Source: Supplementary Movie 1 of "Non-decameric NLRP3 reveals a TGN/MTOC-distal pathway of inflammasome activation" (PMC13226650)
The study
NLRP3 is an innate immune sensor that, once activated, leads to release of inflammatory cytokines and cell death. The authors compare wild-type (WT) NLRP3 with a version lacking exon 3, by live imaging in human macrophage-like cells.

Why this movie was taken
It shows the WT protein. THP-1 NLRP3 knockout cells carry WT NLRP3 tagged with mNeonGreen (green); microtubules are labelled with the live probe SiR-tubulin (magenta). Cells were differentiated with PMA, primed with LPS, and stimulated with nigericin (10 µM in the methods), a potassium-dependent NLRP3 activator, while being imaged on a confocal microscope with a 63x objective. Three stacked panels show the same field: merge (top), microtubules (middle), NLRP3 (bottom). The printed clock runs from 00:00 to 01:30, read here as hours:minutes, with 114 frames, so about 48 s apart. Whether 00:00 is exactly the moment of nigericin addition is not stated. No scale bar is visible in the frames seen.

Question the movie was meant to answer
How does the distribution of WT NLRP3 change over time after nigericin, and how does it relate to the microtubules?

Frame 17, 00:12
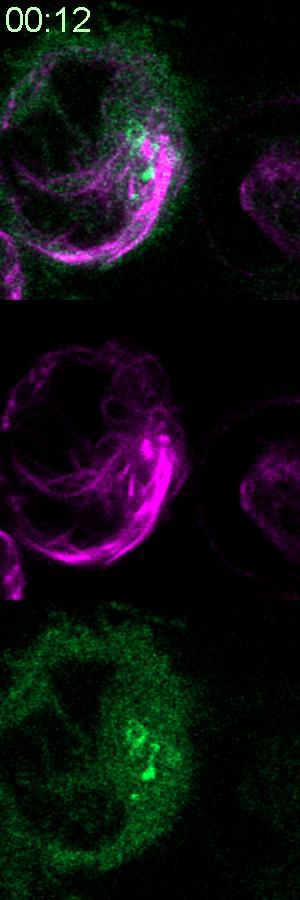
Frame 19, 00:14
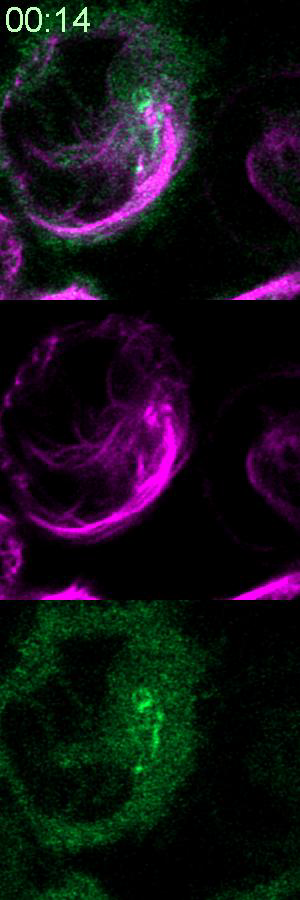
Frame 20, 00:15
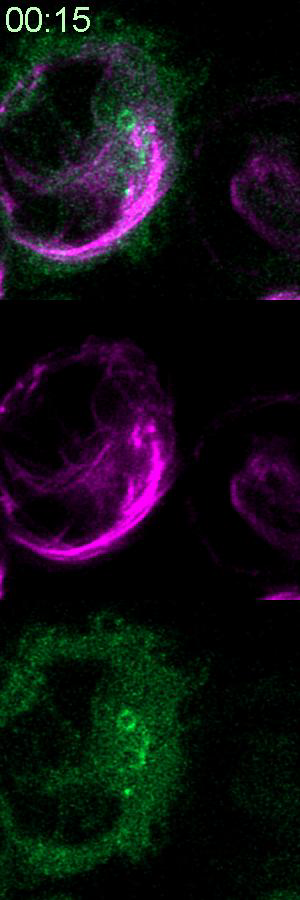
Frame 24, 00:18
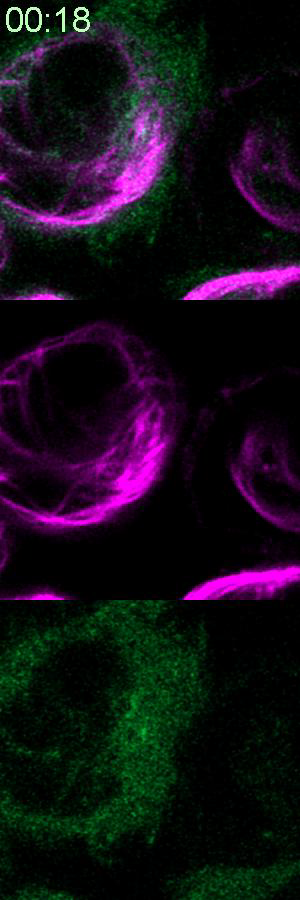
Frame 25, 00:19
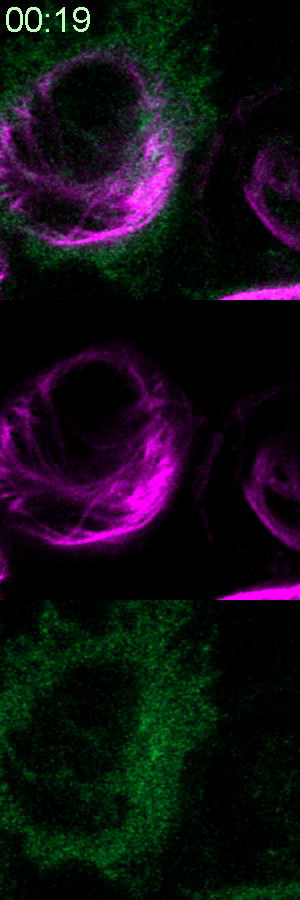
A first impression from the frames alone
The core emerges inside a cluster that resembles the earlier vesicle cluster, and its birth may be hidden by a change of optical section. Seen: at 00:21 the hub again shows separate bright tubulin blobs and a short isolated rod beside the thick bundle, much like the pattern at 00:08-00:12. At 00:15 and especially 00:17-00:20 this detail is replaced by splayed, softer fibres, and the NLRP3 rings and puncta are missing. When the detail returns, NLRP3 is a bright core with satellites in the same place as the old puncta. Inference: the plane through this cell probably left the vesicle cluster and came back. The core may therefore have formed any time from about 00:15 to 00:21, within or on the vesicles, and not suddenly from the diffuse pool at 00:21. This loosens the claim that swelling starts within a minute of assembly. Against a simple stage refocus, the neighbour keeps its pattern from 00:20 to 00:21, so a change in the height of this cell is also possible.

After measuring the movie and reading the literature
Inflammasome core appears before microtubule view changes
In this one cell the imaging plane probably drifted off the NLRP3-coated vesicles for a few minutes, but the bright NLRP3 core is first seen one frame before the microtubule view changes back, so its appearance in this plane is timed to one 48-second step, although a single plane cannot prove that it formed then.

First the limits: this is one cell in one optical plane. No z-stack, vesicle marker or photoconversion exists here, so when and from what the core was truly born cannot be tested.

After nigericin, this macrophage-like cell carries NLRP3 on rings and puncta beside its microtubule hub; minutes later one bright core sits there. The first reader suspected that the core's birth was hidden because the plane left the cluster and returned.

Part of that is right. Across frames 20-26 the hub's blobs and rods give way to splayed fibres and the rings fade. Similarity to frame 17 drops from 0.69 to 0.32-0.50. In a tight crop frame 28 resembles frames 10-17 (0.54-0.59) more than its immediate predecessors (0.37-0.48); a wide crop shows little difference. A section change is the likeliest reason for much of the fading, but fading begins while tubulin is still similar, so real dispersal or merging may contribute.

The key inference is weakened by frame 27, which the reader was not shown. The NLRP3 body is already bright there (141 at frame 26, 221 at frame 27) while the microtubules are still those of frame 26 (correlation 0.81-0.85). They change only in the next interval (0.42). At the registered position frames 23-26 hold a quarter to a third of the frame 27 excess and show no rise. That remainder is high for the cell in frames 24-25, so faint haze is not excluded. Movie 3 cuts both ways: an out-of-focus core is visible as a pale disc, but that core, a mobile distal one, also passes in and out of focus in single steps. I put formation within this 48-second step at about 65%, and unseen earlier formation at about 25%.

The order does not generalise: the core is seen before the abrupt tubulin change in 1 of 3 movies measured. In movies 2 and 3 the tubulin changes with or before the speck, though those specks form away from the hub.

Frame 27 shows a dim centre and broken rim, either defocus or a vesicle rosette. Frame 28 satellites do not clearly map onto old puncta, so vesicle-to-core continuity is plausible but unproven.

The paper says vesicles collapse at the MTOC by 25 minutes and enlarges this cell at 16 and 26 minutes, skipping the gap. NLRP3 on vesicles is established, as is speck before swelling at coarse sampling. What remains is an imaging caution: reasonable for the vanishing vesicles, weaker for the core's timing.

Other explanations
R1, the first reader's version: core formed unseen at any time 00:15-00:21 and was revealed by the returning plane. For: single plane; cores elsewhere change focus in one step (movie 3); weak hub excess in f24-25. Against: the core shows at f27 before the tubulin changes. It needs the core to move in height alone, or an axial shift too small to change tubulin. About 25%. R2, real vesicle dispersal followed by assembly from the diffuse pool. For: fading starts before the largest tubulin change; thresholded cell total falls from 1405 (f27) to 695 (f35). Against: that fall continues long after the core appears and coincides with the cell-shape change, so it is not a mass balance; residual puncta persist. About 20% as the main cause of the disappearance (not exclusive with R1). R3, vesicles collapse into the core (authors' reading). Compatible with a broken-ring image at f27 and satellites at f28-29; no vesicle can be followed across f23-26, and the satellite match is negative. Possible, untested. R4, file artefact: no repeated frames in 1-45 (mean differences 6-20); lateral jumps up to 26 px were registered; core saturates from f28, so later growth cannot be measured. Unlikely.

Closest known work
Nearest: PMC13226650 (source, opened in passages), same cell and the same vesicle-to-MTOC claim; what is left is only the caution about the optical section and the frame 26-27 timing in one cell. PMC9402428 (opened in passages): nigericin puts NLRP3 puncta on dispersed TGN vesicles 0.5-2 um wide, proposed to be incorporated later into a large speck with ASC; HeLa and BMDM, no minute-scale MTOC core birth in the passages read. PMC9810532 (opened in passages): assigns such vesicles to PI4P-rich endosomes. PMC11168392 (opened in passages): THP-1 ASC-GFP, speck precedes swelling with trigger-dependent delay, but 30-min sampling. PMC11310477 (opened in passages): nigericin causes loss of centrosome integrity; GFP-NLRP3 at centrosomal and other sites; no single-cell core timing in the passages read. PMC13139490 (not opened, abstract opening only): tracks ASC-GFP speck lifetime.

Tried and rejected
Matching f28/f29 satellites to earlier puncta with the core masked: no clear match over control frames. Wide-hub registration for plane return: weak; only small crops favour frames 10-17. Laplacian sharpness as a focus measure: nearly flat in f20-28 (0.045-0.052), uninformative. Core growth or mass balance after f28: rejected because of saturation (about 160 or more clipped green pixels). Pure stage refocus: not shown, since the hub pattern shifts relative to the neighbour. A general rule that the core precedes the tubulin change: rejected, 1 of 3 movies measured.

